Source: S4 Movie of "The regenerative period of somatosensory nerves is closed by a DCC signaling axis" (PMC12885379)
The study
The authors use a laser to cut the centrally-projecting axons of dorsal root ganglion (DRG) sensory neurons in living, anaesthetised zebrafish larvae of different ages, film what follows, and test what the Netrin receptor DCC, cAMP and Rac1 do in it.

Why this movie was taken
It belongs to a set comparing actin in growth cones of cut axons across genotypes and drug treatments. This larva is 3 dpf, heterozygous mutant for dcc and bathed in 1% DMSO (vehicle); one DRG central axon was cut. LifeAct-GFP (white), driven by sox10:Gal4, labels filamentous actin in DRG cells, including the growth cone; brighter means more actin. Single panel, larva mounted on its side, maximum projection of a 40 µm z-stack (1 µm steps), one frame every 5 min. Filming starts about 0.1 h after the cut; the printed clock runs to 22:35:00. A red open circle added by the authors marks the growth cone of the cut axon. Scale bar 10 µm.

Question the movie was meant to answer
How do the position, shape and actin brightness of the growth cone change over time after the cut in a dcc+/– larva, and how long do any bright actin periods last?

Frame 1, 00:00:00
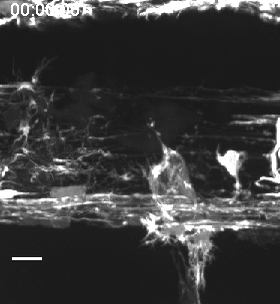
The central axon of a DRG sensory neuron normally climbs from the ganglion beside the spinal cord, crosses the glia-lined cord boundary at the dorsal root entry zone and joins the dorsal longitudinal tract, carrying touch signals inward. In earlier work on developing zebrafish, pioneer growth cones entered using brief, concentrated actin-rich invasive protrusions. This movie asks whether a cut axon can rebuild a growth cone and organise actin that way with one working dcc copy and only vehicle; DCC can link Netrin to actin through Rac1.

Minutes after the cut, the injured neuron probably retains only a short central stump. The most likely candidate leaves the dorsal tip of the oval ganglion as a thin, beaded process roughly 10 µm long, ending in small puncta short of the faint fibres that are probably the dorsal tract. LifeAct-GFP shows no broad, bright growth cone there, so actin has not yet gathered at the tip. The authors' circle is not visible in this frame, so this identification is provisional.

Because sox10 also drives expression in glia, the bright, spiky cells at the ventral root are probably root-associated glia, while the branched cells in the cord probably include oligodendrocyte-lineage cells. Their actin must be kept separate from the axon's.

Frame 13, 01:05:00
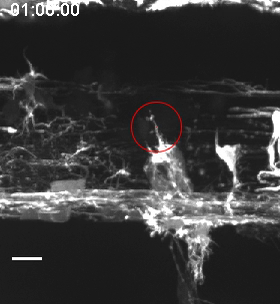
Over the first hour, the injured neuron seems to be moving from a sealed stump to early regrowth, but its growth cone is still slender. The authors' circle first appears at about 30 min and confirms the candidate process, but it is centred below the terminal puncta. Those puncta are therefore probably remnants of the severed axon, not its tip as I had suggested. The stump ended short of them at 30–40 min; by 50–65 min a thin, actin-containing thread bridges the gap, a gain of only a few micrometres. The tip shows no broad, bright actin focus, so there is no invasive-type structure yet.

F-actin instead becomes concentrated at the ganglion's dorsal end, where the axon emerges, after first being bright along one side. This could be cytoskeletal remodelling in the injured cell or a moving satellite glial cell, since sox10 labels both. A fine side protrusion from the ganglion also lengthens, then shortens, probably a filopodium. The neighbouring triangular cell extends processes dorsally and ventrally, showing that protrusion here isn't specific to the cut axon.

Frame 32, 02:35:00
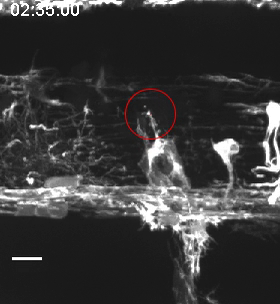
The cut axon is regrowing by repeated withdrawal and re-extension, still without an invasive-type actin structure. Allowing for whole-larva drift, its marked tip first slips back about 2 µm between 01:10 and 01:25, when the thin thread that had reached the puncta shortens and fades. It then regains about 4 µm by 02:30 along the same path. The net gain since the last note is only 2-3 µm, and the tip now sits on the lower terminal punctum. That punctum keeps its place while the tip reaches it, so it could be a remnant the axon contacts or a small actin focus of the growth cone itself. The tip stays narrow, with no broad or sustained bright phase.

From about 01:50 a second process rises from the ganglion beside the axon and persists. It could be a neuronal sprout or a satellite-glial extension. The dorsal actin cap spreads down the ganglion's flanks around a dark oval, probably a cell body or nucleus bordered by actin-rich cortex or glia.

The neighbouring triangular cell shortens its dorsal process and holds an actin-rimmed sphere from 01:15 onward, possibly a phagocytic cup or bleb.

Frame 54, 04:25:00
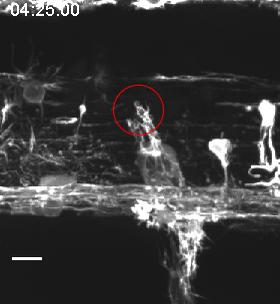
The regrowing axon now builds a larger, actin-rich growth cone, but gains little ground. The marked tip dips by about 2 µm at 02:40-02:55, advances roughly 3-4 µm dorsally by 03:30, then nearly stalls, still about 10 µm short of the probable dorsal tract. Its slender thread has become a broader, lacy column of loops and short spikes. F-actin at the tip brightens at 03:25 and stays bright for about an hour: as a compact looped tip until about 04:00, then as a more distributed network. Such a network suggests repeated filopodial and lamellar probing, rather than one sustained invasive focus.

The companion process brightens alongside it, so some of this actin may belong to a branch or to satellite glia enclosing the axon. As both strengthen, LifeAct signal fades along the ganglion's flanks and condenses into a transverse band at their base, perhaps reflecting redistribution of actin toward the outgrowth.

The neighbouring cell's rimmed sphere becomes less distinct, while a rounded, filopodia-bearing cell becomes visible near the dorsal tract, well away from the cut axon; its identity is uncertain.

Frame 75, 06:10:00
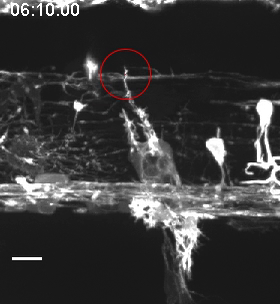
The cut axon switches from stalling to rapid extension, and its tip reaches the dorsal tract in projection. Until about 05:00 the growth cone barely advances while its F-actin gathers into a compact looped focus. By 05:20 a small looped tip has pushed ahead of this focus, and by 05:50 a thin shaft carries it to the tract. It gains roughly 10 µm in those 50 min, then slows to about a micrometre over the next 20 min, suggesting it has met the tract fibres; the projection cannot prove it has entered the cord.

The bright focus lasts roughly 20–40 min and precedes extension, so it could be a brief invasive-type structure, or a growth cone pausing to reorganise. The advancing tip itself is small and only modestly bright.

Much of the lacy column and its companion process stay behind, so my earlier note probably assigned too much of that actin to the growth cone; some may be satellite glia or side branches. A separate sox10-lineage cell brightens beside the tract near the arriving tip, without clear contact.

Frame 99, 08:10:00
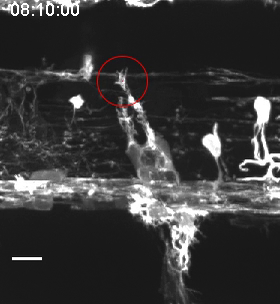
The regrowing axon stops advancing at the dorsal tract and reorganises its tip. Allowing for drift, the growth cone's marked centre falls back about 3 µm, mostly around 06:50–07:10, as the single thin tip forks and spreads into a small web. By 07:30 this has condensed into a compact, brighter actin focus with several short filopodia, still present at 08:10. That makes a bright period of at least 40 min, though it is small and spiky.

Its position at the tract fits either a renewed attempt to invade the cord or a growth cone probing for direction after contact. Uninjured DRG axons normally branch rostrally and caudally after entry; no such branch is visible here, so reaching the tract in projection has not yet become growth along it.

Actin-rich material climbs behind the tip, thickening the once-thin shaft, and the companion process lengthens by 2–3 µm. Both could be axonal branches or satellite glia following the axon. Actin along one ganglion flank brightens and fades repeatedly, which weakens my earlier idea of a lasting redistribution toward the outgrowth.

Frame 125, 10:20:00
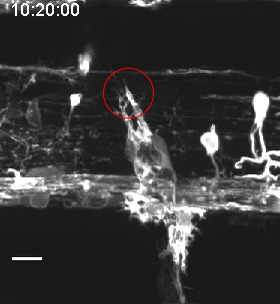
The regrown axon fails to hold its position at the dorsal tract: it overshoots, lingers at tract level, then retracts. Allowing for drift, a rounded, looped tip pushes about 2 µm beyond the tract in projection by 08:30 and falls back. A slim spike then carries the growth cone some 4-5 µm beyond it at 08:55-09:15. By 09:25 it is back at tract level and stays within about a micrometre of it for half an hour. Only from 09:55 does it withdraw steadily, ending about 7 µm short at 10:20. Stable entry should have anchored it, so it was more likely exploring the cord surface, which weakens my suggestion of a renewed invasion attempt.

F-actin at the tip is weak while the thin spike overshoots, then gathers into one of the brightest foci so far, a compact fork at 09:25-10:00. That bright phase coincides with the pause at the tract and is followed by retraction, not entry, as the tip thins to a tapered point that brightens again along its length. In earlier work, axons cut in wild-type larvae also formed short-lived actin foci at the entry zone, about 26 min each, then retracted [PMC6996490]. Weak adhesion and actomyosin contraction could explain the withdrawal, though neither is visible here.

The companion process persists with looped, spiky ends, and actin fills the gap between the two processes near the ganglion, perhaps satellite glia or gathered, retracted membrane.

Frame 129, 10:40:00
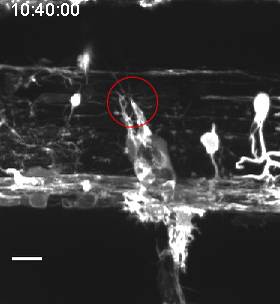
The cut axon keeps retracting, then pauses, so the withdrawal looks self-limiting rather than a collapse of the whole process. The growth cone loses about 3 µm more, mostly between 10:20 and 10:30, and holds still from 10:35, roughly 10 µm short of the dorsal tract in projection. Its slender spike shortens to a blunt point on a still actin-rich shaft, with no new compact focus. Faint hair-like filaments, probably filopodia, still reach dorsally, but the longest, which crosses the tract in projection, springs from the companion process rather than from the marked tip.

The companion process holds its length and now extends further dorsally than the marked tip. Retraction is therefore local to the marked process while probing continues beside it. The companion could be a separate branch of the axon or a glial extension; bearing the longest filopodia fits a growth-cone-like branch but does not exclude glia.

Inside the cord, a dim sox10-lineage cell appears to slide its body round an arched process within 20 min, probably a migrating oligodendrocyte-lineage cell, without contacting the axon.

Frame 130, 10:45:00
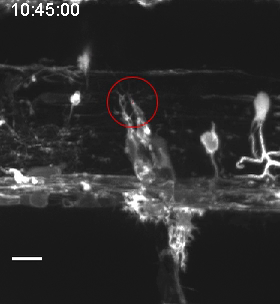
The cut axon stays paused: its marked tip has not moved in these five minutes, still about 10 µm short of the dorsal tract, and the companion process keeps its slight dorsal lead. This supports a self-limiting withdrawal.

The growth cone's dimming should not be read as actin loss. Ganglion, root-associated glia, cord cells and tract fibres all fade together within one frame, which points to a change in imaging or display, so actin brightness in this frame cannot be compared with the frames before it. The long dorsal filaments are now hard to see, so I cannot say whether those filopodia retracted; a few short ones remain around the two tips.

With less saturation, F-actin in the marked process looks densest low on the shaft, near the ganglion, and modest at the tip, with no compact invasive-type focus. The ventral-root glia resolve into a lattice of actin-rich strands, probably cortex and fine processes wrapping the root axons.

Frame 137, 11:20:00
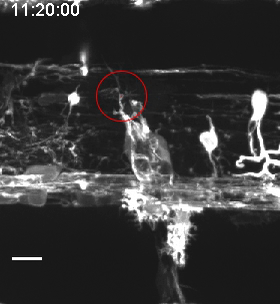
The regrowing axon now seems to be probing from its companion process rather than from the process marked until now. The field regains its earlier brightness by 10:55, so the dimming at 10:45 was a passing imaging effect. At 11:05 the authors' mark moves to the companion's tip, so the marked position jumps about 4 µm sideways and 2-3 µm dorsally without any one tip growing that far. This weakens my reading of the companion as separate or glial: both are probably branches of one cut axon, though the trace could instead have been corrected.

The companion's core barely advances and stays roughly 8 µm short of the dorsal tract, but it sends out lateral filopodia and a long, thin one that crosses the tract in projection. The formerly marked process becomes blunt, ending in a small actin knob by 11:15. Neither tip builds a large, compact focus, and F-actin at the marked tip is now much weaker than during the retraction, partly because a different, slimmer process is being followed.

Along the ganglion, actin outlines one flank and a rounded cell profile, while fine loops at its base appear and vanish within minutes, probably remodelling satellite glia.

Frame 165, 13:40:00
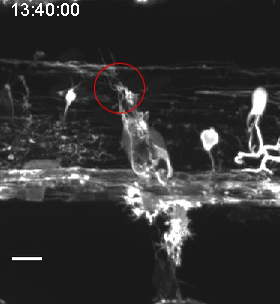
The regrowing axon is probing more than advancing. Allowing for drift, its marked tip gains only about 1-2 µm in over two hours and remains roughly 7 µm short of the dorsal tract. A web of fine filopodia fans rostrally and dorsally from the tip throughout, and by 13:40 two thin filaments cross the tract in projection, while the core stays put. Filopodia are thus touching or passing the tract region without pulling the axon in, probably because adhesion is too weak or brief.

F-actin gathers at the tip into a small compact focus by 12:55 and becomes star-shaped by 13:15. The rise is modest and flickering and has not clearly ended by 13:40, so it has lasted at least 45 min without extension, unlike the focus near 05:00.

The formerly marked process extends toward this tip and meets it in projection by 12:55, consistent with two branches of one growth cone, although satellite glia remain possible. Actin also thickens along the ganglion's caudal flank, probably glial remodelling.

Dorsal to the tract, the bright sox10-lineage cell seen since about 05:00 comes apart from about 12:05. Rounded, very bright bodies leave its place, pass caudally above the axon and are out of view by 13:05. They could be fragments of a dying cell, perhaps being carried or drifting, or small rounded motile cells; none is seen to touch the axon.

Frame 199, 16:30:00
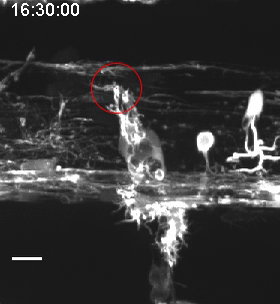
The cut axon is stalled but not quiescent: its growth cone keeps probing while its core holds position for almost three hours. Allowing for drift, the marked tip stays roughly 7 µm short of the dorsal tract, apart from surges of 1-2 µm at 14:00, 15:40 and 16:20 that are lost again within about ten minutes. Fine filopodia cross the tract in projection repeatedly, the last at about 16:15; by 16:30 the longest runs rostrally, about 8 µm, at the level of the tip. The growth cone may be redirecting its search after failing to gain lasting dorsal adhesion.

F-actin strengthens at the tip from 13:45 and along the shaft and two blunt prongs from about 14:35. From 15:00 it is mostly as bright as the earlier foci, and from 15:50 it is bright continuously. This stretched, prolonged enrichment contrasts with the compact focus near 05:00, and no rapid extension follows. Glia may contribute some of it.

Along the ganglion's caudal flank, the thick actin strand thins as a ring about 3 µm across forms at its ventral end by 14:30, persisting to 16:30. It is probably a phagocytic cup or a rounded, retracted process of satellite glia.

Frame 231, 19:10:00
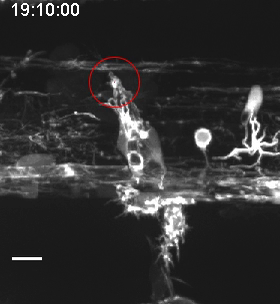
The stalled axon holds a strong, long-lasting actin concentration at its tip and makes one short dorsal attempt. F-actin near the mark stays bright almost without a break through this interval, making a bright period of over three hours so far and the longest in the movie. The two blunt prongs give way by 17:50 to a single compact, star-shaped tip with few filopodia. Such concentration at a stationary tip resembles the invasive state described in pioneer axons, where it lasts about 40 min [PMC6362287, PMC6996490]; here it sits below the tract, and some of it may be glial.

Allowing for drift, the marked tip stays still through 18:20, advances about 3 µm by 18:35 to within 3-4 µm of the tract as a thin extension ahead of the bright focus, then loses most of that gain by 18:50. Actin at the tip dips only during this advance and is bright again from 18:40. A dorsal filopodium reaches the tract in projection at 16:55, and the long rostral one shortens, so my suggestion of a lasting rostral redirection is not supported.

The caudal ring vanishes within one frame at 16:45, so it was transient. A larger ring, about 5 µm across when full, forms near the ganglion's rostral base by 18:05 and persists, perhaps a phagocytic cup or a rounded glial cell's cortex. From the caudal flank, a fine process extends ventrally, shortens and thickens, then re-extends, probably glial probing.

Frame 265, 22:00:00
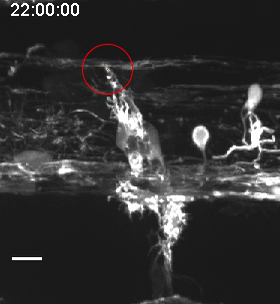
The regrowing axon makes its second long visit to the dorsal tract, about two and a half hours so far, but has not visibly settled there. A thin extension ahead of the bright focus already touches the tract in projection by 19:20. Allowing for drift, the marked growth cone then advances about 6 µm along its path, mostly between 19:30 and 19:35. Until about 21:40 it stays near tract level while sawing back and forth, up to 2 µm beyond it at 20:25 and 21:00 and about 1.5 µm short at 20:45. It ends just short of it at 22:00.

The long bright period at the tip ends as this extension begins: F-actin is still intense at 19:30 and falls by about half within five minutes, as the focus is left behind on the shaft. This repeats the order seen near 05:00, actin gathering at a stalled tip and then a slender tip pulling ahead, so the concentration may prepare extension, although the movie cannot show cause. The arriving tip is slender, sends filopodia past the tract, and shows only a brief small bright point around 21:00-21:10. By 22:00 its F-actin is a row of small puncta, and most actin remains low on the shaft. No branch along the tract can be picked out, though one could be hidden among the labelled fibres there.

The ring at the ganglion's base narrows by 20:35, looks briefly filled at 21:05, then shows a ring again from 21:15, so it is reshaping rather than closing for good. The fine caudal process again extends ventrally, then fades.

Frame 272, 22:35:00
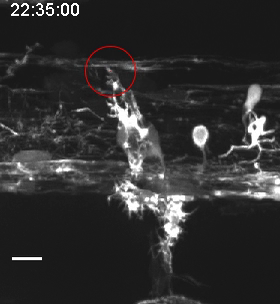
The regrowing axon ends the movie just below the dorsal tract, slipping slowly away rather than settling or withdrawing far. Allowing for drift, its marked tip loses 1-2 µm with small back-and-forth steps and finishes about 3 µm short of the tract in projection. The row of actin puncta gives way to a small focus a few micrometres behind a faint, spiky tip by 22:25-22:35; most F-actin stays low on the shaft, some of it perhaps glial.

Over 22.6 h, this dcc+/– neuron rebuilt a motile growth cone and reached the tract on two long visits, but showed no visible branch or growth along it. Its early bright actin phases lasted from about 15 min to an hour; the late one was nearly continuous for about four hours, up to five counting its flickering start. Extension followed the end of two of these phases. One larva cannot show whether reduced DCC matters.

The ring at the ganglion's base opens into thinner strands, favouring reversible glial remodelling over a completed phagocytic cup. A branched oligodendrocyte-lineage cell retracts a process about 2 µm and widens an actin-rimmed loop.

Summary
A cut DRG central axon must rebuild a growth cone, reach the cord's dorsal root entry zone and hold on there. In uninjured pioneer axons, entry uses concentrated actin-rich protrusions lasting about 40 min; axons cut in wild-type larvae formed actin peaks of only about 26 min and then retracted [PMC6362287, PMC6996490]. DCC can couple Netrin to actin through Rac1. Here the dcc+/– neuron began with a short, thin stump and regrew only a few micrometres by 04:25. F-actin then gathered at the tip, and the axon extended about 10 µm between 05:00 and 05:50, reaching the dorsal tract in projection. It stayed near the tract for about four hours, overshot by 4–5 µm at 08:55–09:15, paused at tract level, then retracted to about 10 µm short by 10:40. From 11:05 to 18:20 its marked tip stalled while filopodia kept probing and, late on, actin built up strongly. A brief advance at 18:20–18:35 was mostly lost by 18:50. The axon reached the tract again at 19:35, sawed back and forth there for over two hours, and ended about 3 µm short. The growth machinery therefore kept working, but lasting anchorage or growth along the tract was never visible.

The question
Largely answered for this larva. Position and shape are clear: a thin tip (00:30–02:35), lacy network (04:25), slim advancing tip (06:10), fork at the tract (09:25–10:00), retracted spike (10:40), blunt prongs (16:30), compact star (17:50) and spiky tip below the tract (22:35). F-actin at the marked tip was bright for about 60 min from 03:25, at least 15 min from 05:00 before the tip left the focus behind, 60 min from 07:30, 35 min from 09:25 and 35 min from 10:10. It then rose from 13:45 and was nearly continuously bright from 15:40 to 19:30, about four hours, or nearly five counting a flickering start at 14:50. This ended abruptly as the axon extended back to the tract. In the wild-type vehicle movie of the same study, the same measure on that movie's own scale gave no bright period longer than about 50 min. Prolonged actin retention thus fits reduced DCC, but one larva of each genotype cannot prove it. Possible glial actin, saturated signal and the mark's switch between processes at 11:05 limit the answer; the dimming at 10:45 lasted only one or two frames and does not.

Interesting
1. Two parallel processes leave the ganglion from 01:50, and they behave differently at 10:20–10:40, when the companion bears the longest filopodia, but meet in projection by 12:55. They could be competing branches of one axon, or axon plus satellite glia. Confidence that both persist is high; their identity is uncertain. Test with separate neuronal and glial membrane labels.

2. Actin rings form and vanish around the ganglion: a caudal one from 14:30 that disappears within one frame at 16:45, and a larger rostral one from 18:05 that narrows, looks filled at 21:05, reappears by 21:15 and opens by 22:35. They could be glial phagocytic or macropinocytic cups, or rounded processes. Confidence is high for the rings, low for function. Test with a glial label, a phagosome or pH reporter, and uncut ganglia.

3. Two other sox10-lineage cells change. A neighbour has a dorsal process at 06:10 and 10:40 but is rounded with only a ventral one at 16:30 and 22:35. Another, dorsal to the tract, comes apart into bright round bodies that pass above the axon at 12:05–13:00. Differentiation, cell death, injury response or phototoxic stress could explain these. Confidence is high for the changes, low for their cause. Test with lineage markers, a death reporter and uncut controls.

